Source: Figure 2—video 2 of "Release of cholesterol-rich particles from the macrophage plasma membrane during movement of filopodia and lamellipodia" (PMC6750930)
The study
The authors ask how cultured macrophages come to leave particles of about 30 nm on the surface around them. They combine live-cell microscopy with scanning electron microscopy, and test drugs that act on the cytoskeleton: latrunculin A (depolymerizes actin) and blebbistatin (inhibits myosin II).

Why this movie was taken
It is one of two vehicle controls for the drug movies. Mouse peritoneal macrophages were plated on glass-bottom Petri dishes in medium with the solvent DMSO alone, with no drug; the frames are labelled "DMSO Control". It is a single grey live-cell view; no fluorescent marker is mentioned for it. Images were taken every 5 min, and the caption for this set of movies gives a total of 18 h. The file has about 126 distinct frames, fewer than that would require, so the exact time per frame is unsure. No clock or scale bar is visible in the frames supplied.

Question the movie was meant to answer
How do the shape, edges and position of macrophages behave over time in vehicle alone, as a comparison for drug-treated cells?

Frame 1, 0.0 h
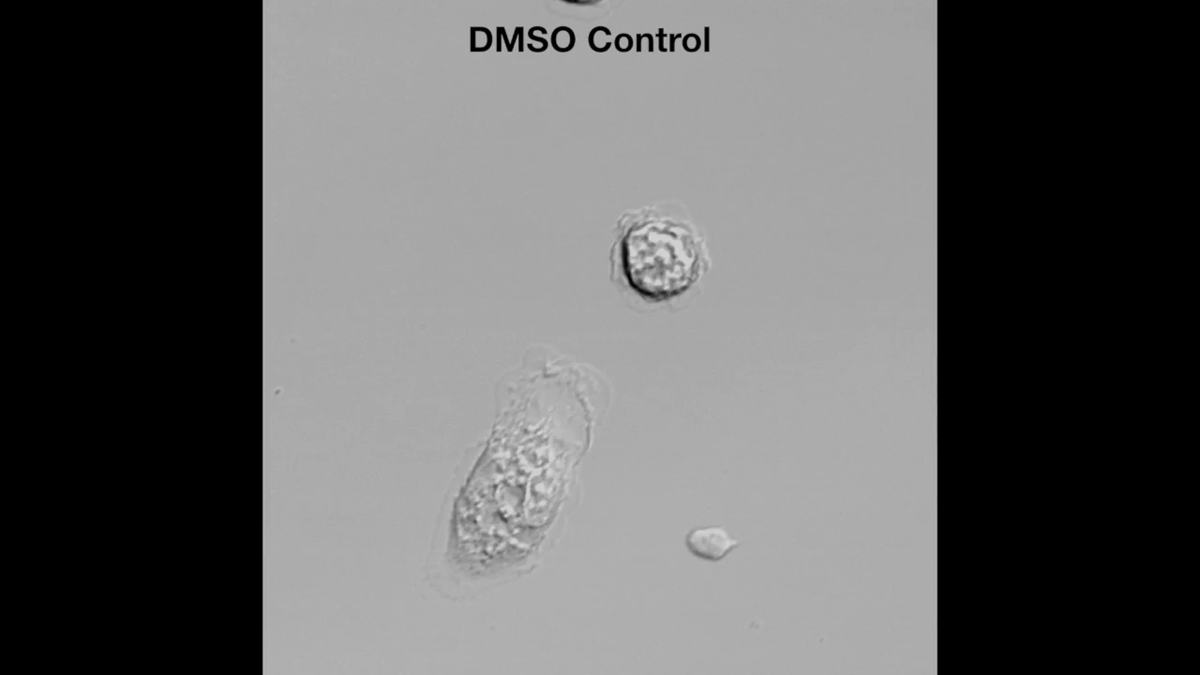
Resident macrophages crawl by pushing out thin sheets, lamellipodia, in which branched actin grows against the membrane; they grip the glass through adhesions, and myosin II pulls on the actin network to draw in edges and bring the cell body along. Edges that fail to grip can fold back as ruffles. The study asks how this machinery leaves roughly 30 nm particles on the substrate, probably where membrane adheres and is then pulled away. The particles are far too small to resolve here, so this vehicle movie can only show the baseline edge behaviour, with actin and myosin undisturbed, against which latrunculin and blebbistatin are compared.

At the start, the two main macrophages are in different states of spreading. The lower one is elongated and well attached: its vesicle-rich body fills the rear and middle, while a thin, organelle-poor lamella with a folded, ruffle-like margin fans out toward its neighbour. It looks polarized that way, but a thin skirt also surrounds the opposite end, so a single frame cannot establish its direction of travel. The upper macrophage keeps a tall, rounded body, steeply shaded by its thickness, yet a frilly skirt rings it, so it too is attached and probably ruffling. The small, smooth, pointed body nearby shows no lamella; it may be a lymphocyte or a cell fragment.

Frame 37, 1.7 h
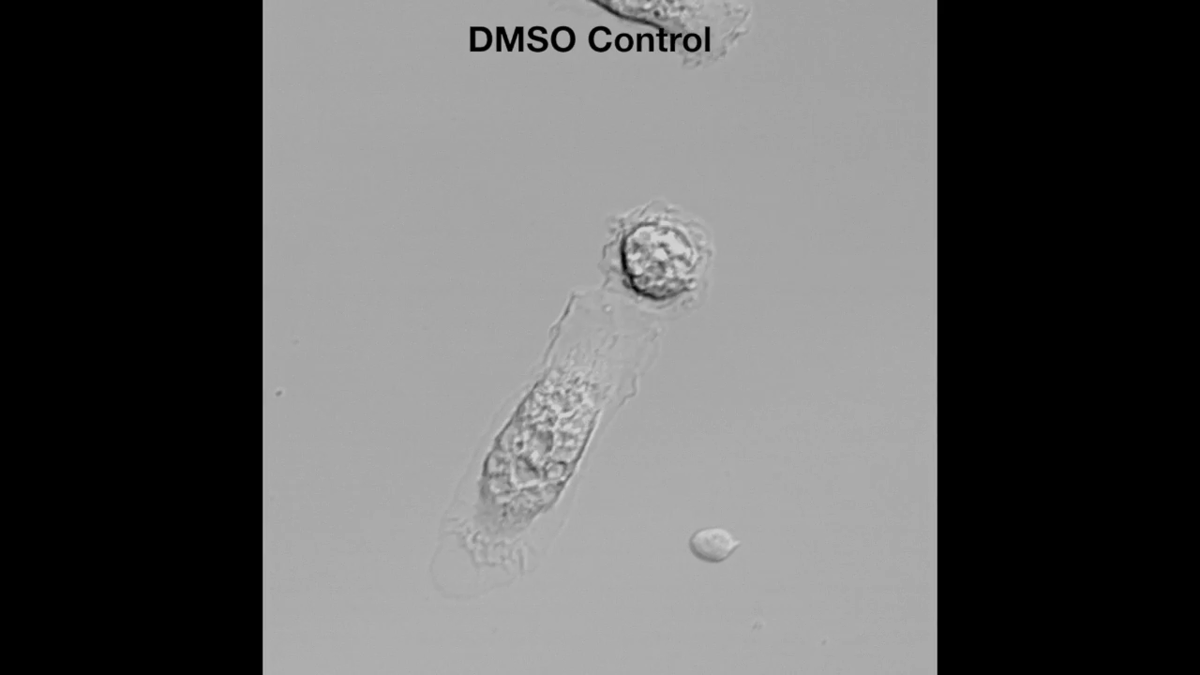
The lower macrophage is crawling toward its rounded neighbour, which settles the direction the first frame left open. Its front alternates between flat protrusion and upright, folded ruffles, probably as actin growth outpaces adhesion and the unanchored edge folds back. The net advance is small at first, then quickens after about 0.9 h, and by 1.4 h the lamella reaches the neighbour's skirt. Contact could be chance; nothing here shows attraction.

The vesicle-filled body follows, but the rear margin stays almost where it was, so the cell lengthens and leaves a broad, thin sheet with folds behind the body. Rear adhesions are probably holding while myosin II draws the body forward. The rear edge also ruffled and re-spread earlier, so this sheet is not purely passive.

The rounded macrophage constantly remodels its skirt without moving, confirming ruffling: active edges alone don't produce travel without polarity. A third macrophage has advanced into view behind a ruffled front. The small pointed body remains inactive.

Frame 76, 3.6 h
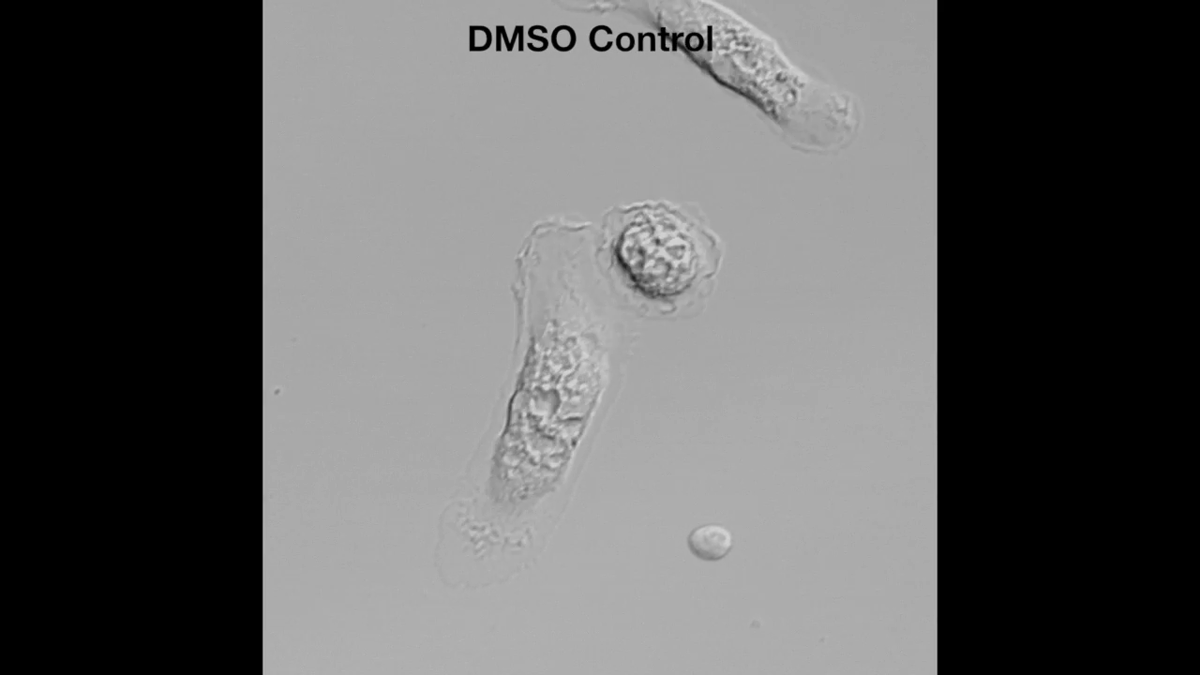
The lower macrophage is turning its front past the rounded neighbour. Until about 2.4 h its lamella pressed against the neighbour's skirt; from 2.7 h, and most clearly after 3.0 h, the ruffled edge grew along the free flank while the side facing the neighbour drew in, bending the cell. Protrusion was probably suppressed or simply blocked at the contact, so actin assembly continued where the edge was free.

The vesicle-filled body keeps following slowly and steadily, by about a quarter of its own length, while the rear sheet hardly moves. The cell therefore stays stretched, and rear adhesion probably still limits its travel. By 3.6 h faint, short streaks lie where the neighbour-facing margin was. They may be retraction fibres, membrane left at adhesions as the edge withdraws.

The third macrophage advances further and fairly steadily, its body following behind a broad front, on a path that passes the others. The rounded macrophage still ruffles in place, but its skirt has widened, so it is spreading without travelling. The small body has lost its point and rounded up by 2.7 h, so it is not wholly inert, though it does not crawl.

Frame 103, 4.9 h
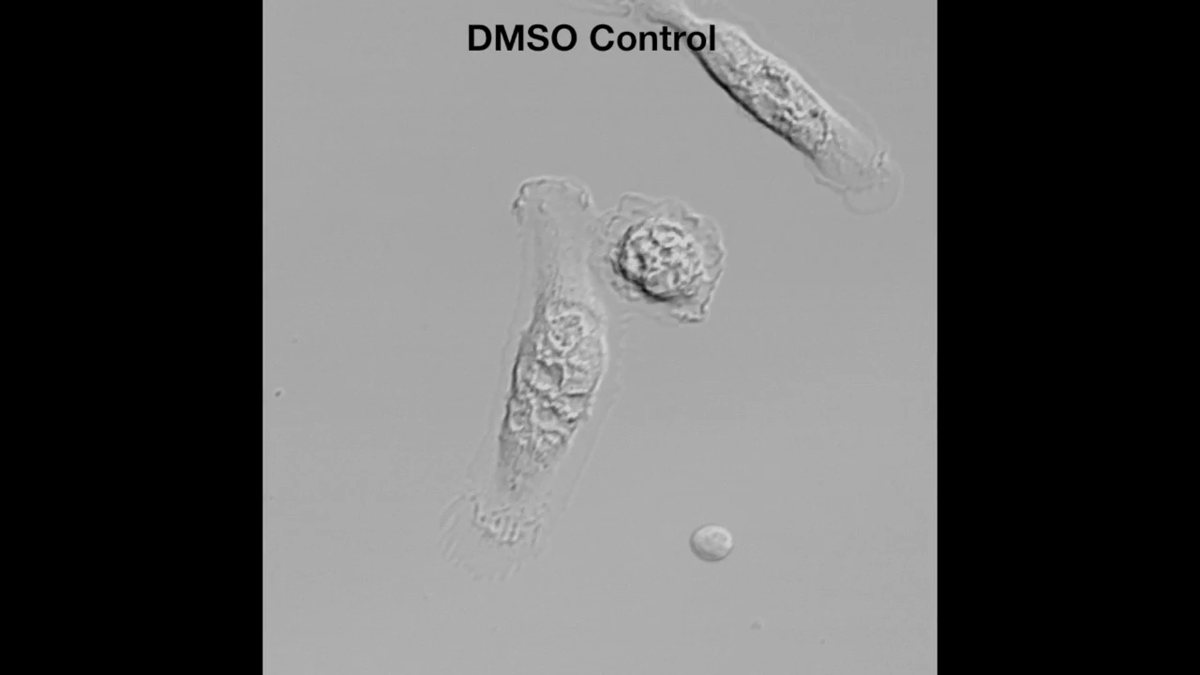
The lower macrophage is beginning to release its rear, the step that had lagged behind protrusion. From about 4.2 h the smooth margin of its rear sheet breaks up into fine, roughly parallel streaks, and by 4.9 h the fold behind the body is comb-like too. These are probably retraction fibres: membrane stays tethered at adhesions while myosin II draws the cytoplasm between them forward. The streak tips remain near the old rear edge, so detachment is incomplete. The streaks left beside the neighbour also persist, strengthening the earlier reading of them as retraction fibres. Such tethered membrane is a plausible source of the surface particles, but this movie cannot show that.

Meanwhile its front advances in small steps past the rounded cell, and its body moves forward and tapers behind. The third macrophage advances further, its rear narrowing to a thin tail with trailing strands, so its front and body are better coupled. The rounded macrophage keeps ruffling in place.

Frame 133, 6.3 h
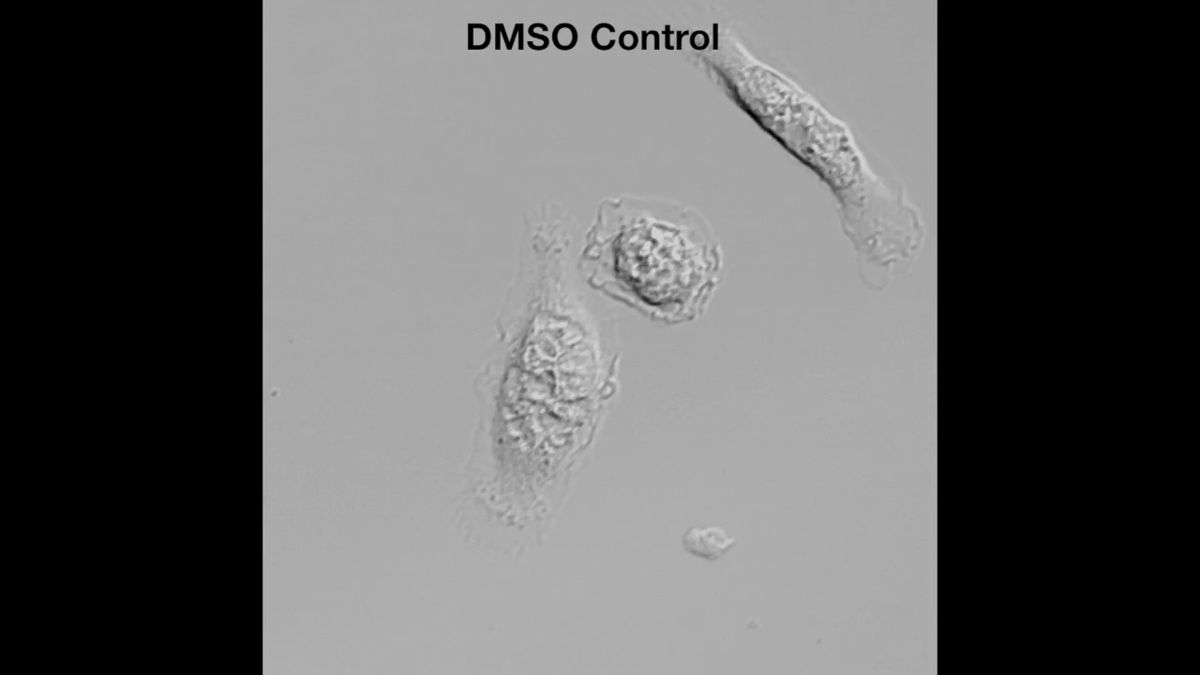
The lower macrophage is losing its front-to-rear polarity: the front gives way before the rear has fully let go, so the release noted at 4.9 h has not become forward travel. Its broad ruffled lamella loses its ruffles and narrows to a taper by 5.6 h, and by 6.3 h the tip has pulled back and frayed into fine streaks, like the rear. These are probably retraction fibres, so both ends now appear to leave tethered membrane. From 5.6 h ruffles appear along the flanks, first on the side away from the neighbour, then on both, suggesting that actin assembly has moved there as the front failed. The body shortens, broadens and slips slightly rearward, as if contraction were drawing in both ends.

The third macrophage keeps its polarity, moving body and tail forward while its front narrows, then fans out again and bends. The rounded macrophage still ruffles in place. The small body becomes irregular and pointed again by 6.1 h, so its earlier rounding was reversible.

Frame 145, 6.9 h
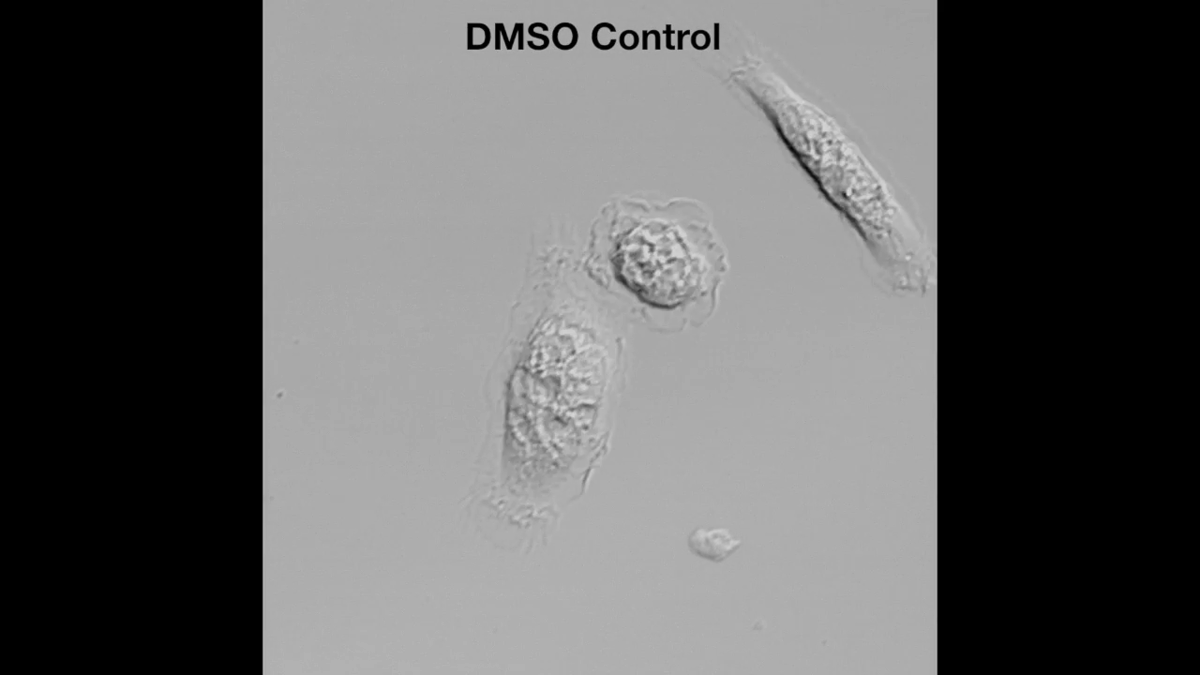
The third macrophage completes a crawling step that the lower macrophage cannot. Its vesicle-filled body advances by a good part of its own length and catches up with the front, which straightens and narrows. Its tail follows, and by 6.8 h the frayed rear end is clearly in view, with faint strands trailing behind. Myosin II contraction is probably pulling body and tail forward as rear adhesions release, though some membrane evidently stays tethered.

The lower macrophage remains unpolarized and goes nowhere. Its former front withdraws a little further, leaving fine streaks beyond the clumped tip, while the streaked rear holds its place. A thin sheet spreads at the shoulders behind the old tip, and ruffles shift along the flanks, prominent on the side away from the neighbour at 6.8 h and on the opposite side near the rear at 6.9 h. Actin assembly probably continues, but no one edge dominates.

The rounded macrophage alternates between raised folds and flatter skirt without travelling, as before.

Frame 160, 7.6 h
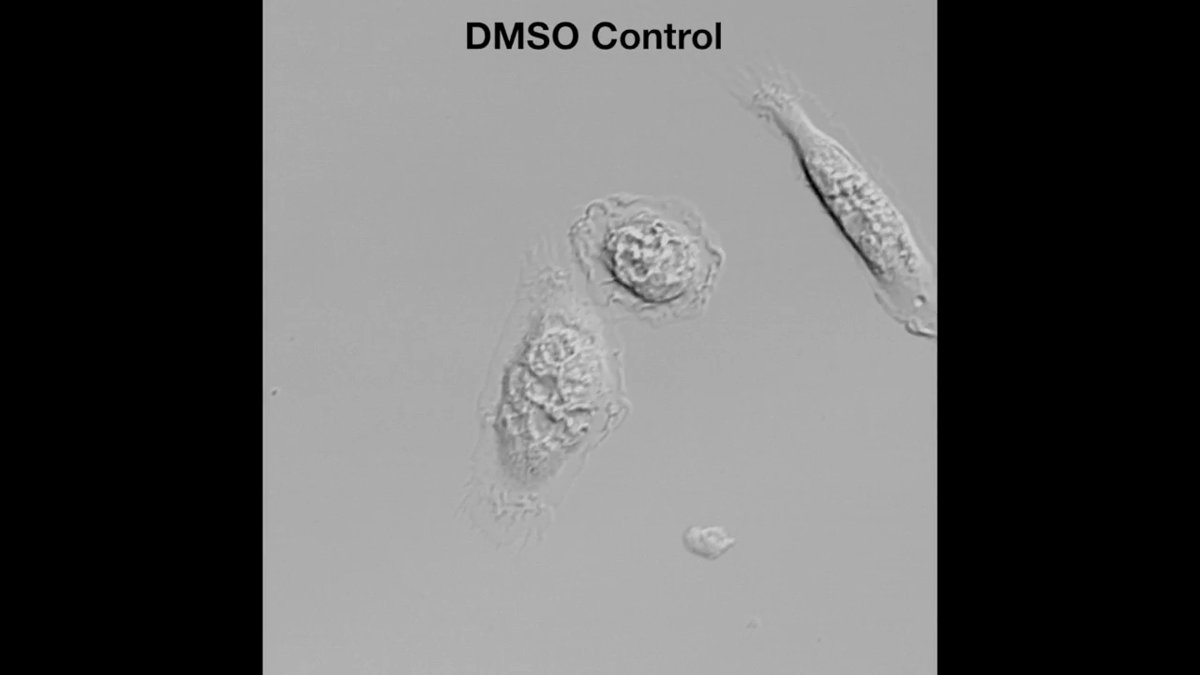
The third macrophage keeps crawling, now with its rear lagging its body. Its front spreads as a flat lamella at about 7.0 h, lifts into a folded margin by 7.2 h, and begins to leave the view from 7.3 h. The vesicle-filled body advances further than the frayed rear end, drawing the organelle-poor tail into a narrow stalk. Fine strands fan out behind that end, probably retraction fibres still anchored to the glass. Myosin II is probably pulling against adhesions that release gradually, so crawling itself can leave tethered membrane.

The lower macrophage remains unpolarized. The clump at its former front draws back towards the body while the fine streaks beyond it persist, supporting retraction rather than renewed protrusion. Ruffling on the neighbour-facing flank moves from near the rear to mid-body, where a small rounded lobe projects by 7.5–7.6 h; this could be an attempt at a new front, but the body has not followed.

The rounded macrophage still ruffles in place, its skirt now reaching further towards the lower cell's withdrawn tip.

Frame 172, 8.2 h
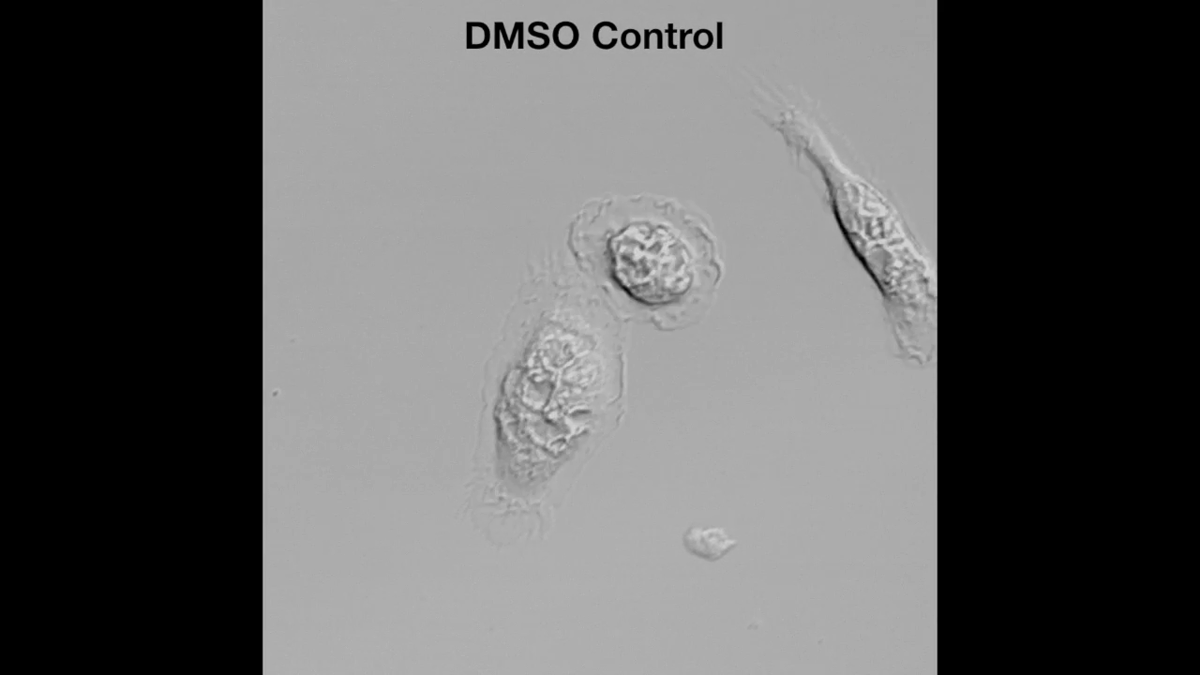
The lower macrophage is swapping upright folds for flat, thin sheets, but it still has no dominant front. The lobe on its neighbour-facing flank does not become a leading edge: it subsides, leaving a smoother margin by 8.2 h. The clump at the former front disperses into a thin sheet among the persistent streaks. At the opposite end a small rounded sheet stays strung between the streaks, its scalloped edge almost exactly where it has been since about 6.8 h. It looks like a remnant of the old rear sheet held by adhesions, rather than membrane newly pushed out. The rear therefore stays anchored, no front pulls against it, and the body stays put.

The third macrophage keeps crawling. Its body advances more than its frayed rear, thinning the stalk further, though that end also slips forward, so its adhesions are probably yielding gradually. By 8.2 h a fringe of strands lines the stalk's flank, suggesting that narrowing sides, as well as the rear tip, leave tethered membrane.

The rounded macrophage's skirt becomes flatter and more continuous around a compact body, without travel.

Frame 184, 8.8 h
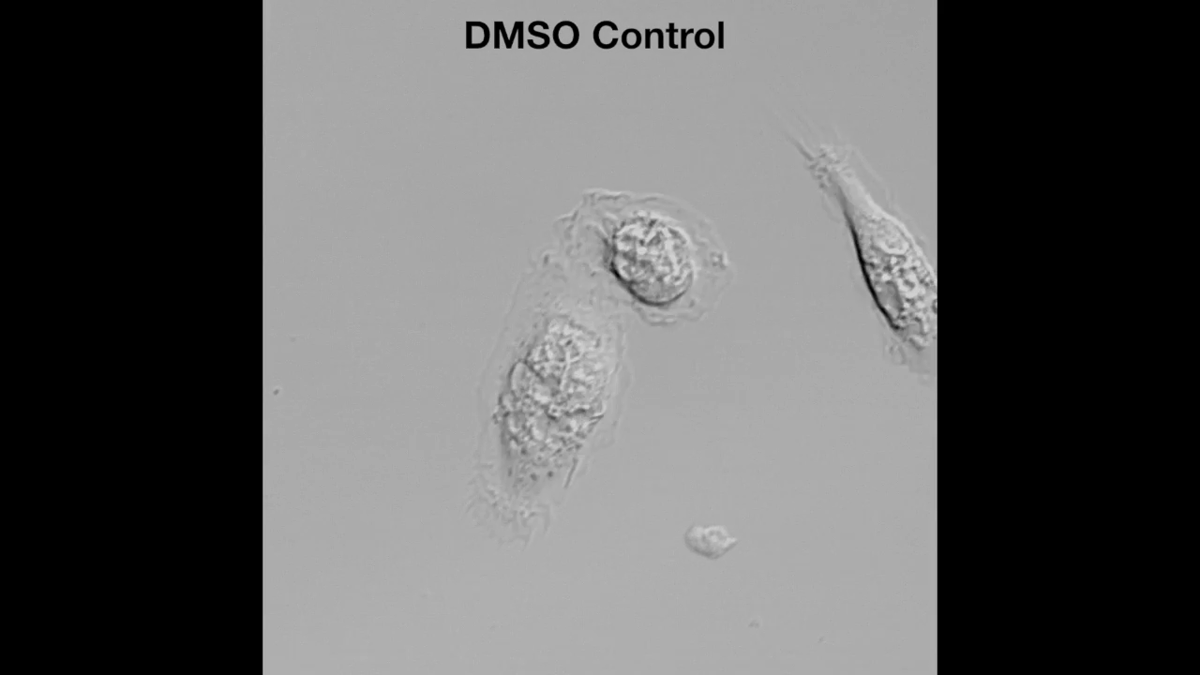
The third macrophage is now bringing its rear along with its body, so the lag noted since 7.6 h is easing. The frayed rear end slips forward fairly steadily, by roughly as much as the body, and the stalk becomes shorter and more conical. Rear adhesions are therefore probably yielding about as fast as myosin II pulls. Longer, straight strands now trail behind the rear and persist beside the vacated flank, strengthening their reading as retraction fibres. Small flank ruffles at 8.5 h soon subside.

The lower macrophage still gains no front. Its small rear sheet keeps its scalloped edge until about 8.5 h, then wrinkles among the streaks by 8.6–8.8 h without clearly letting go, so the rear remains tethered. Its opposite end stays flat and thin, covering ground where streaks had stood, while ruffles come and go along its flanks and the body stays put.

The rounded macrophage sends more skirt toward that thin end, with raised folds at 8.7 h. By 8.8 h the two margins abut or overlap, but its body still does not travel.

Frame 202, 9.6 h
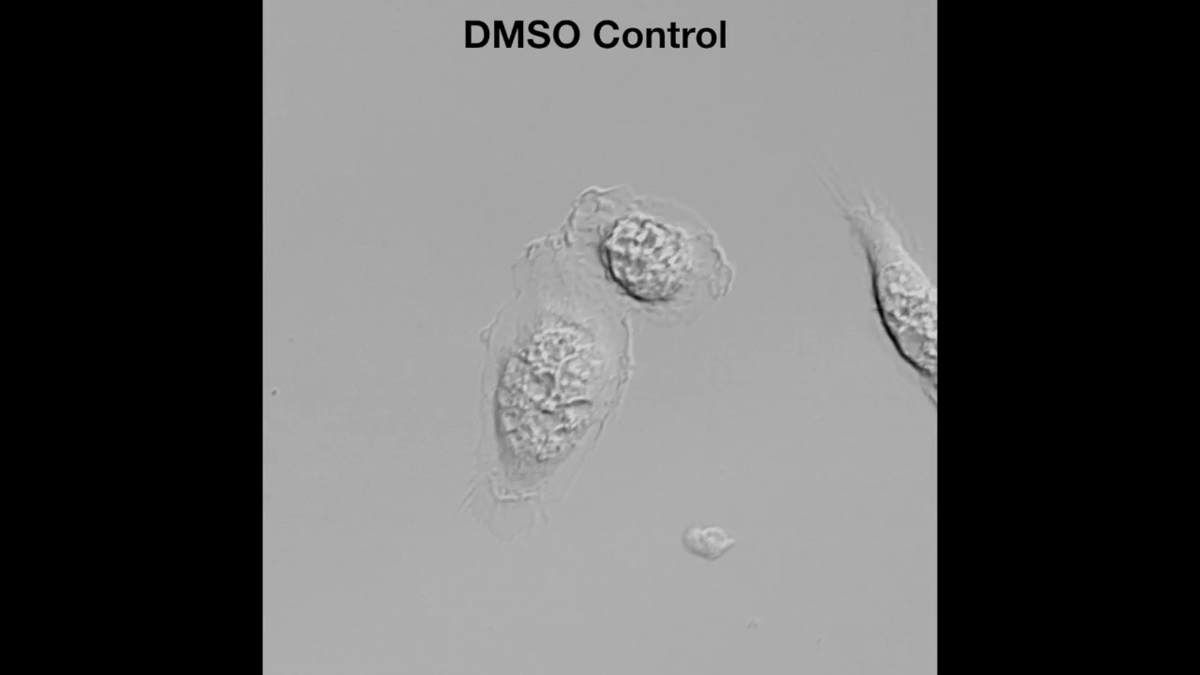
The lower macrophage is widening its sheet towards the rounded neighbour, perhaps rebuilding its old front, but without yet moving that way. Ruffling on the neighbour-facing flank at 8.9 h subsides by 9.2 h. Folds then rise on the opposite flank and, by 9.6 h, edge the broadened sheet beside the neighbour's skirt. Actin assembly has probably strengthened at this end, although folds on both flanks show that it is not confined there. The vesicles gather into a more compact mass while the rear margin draws in slightly, leaving a folded edge inside the persistent streaks; the rear is probably contracting from tethered membrane.

The third macrophage keeps crawling out of view. Its rear continues to keep pace with its body, the conical tail stays short, and long strands still trail behind, consistent with steady adhesion release that leaves some membrane tethered.

The rounded macrophage keeps reshaping its skirt without travel, even with its margin against the lower cell's sheet.

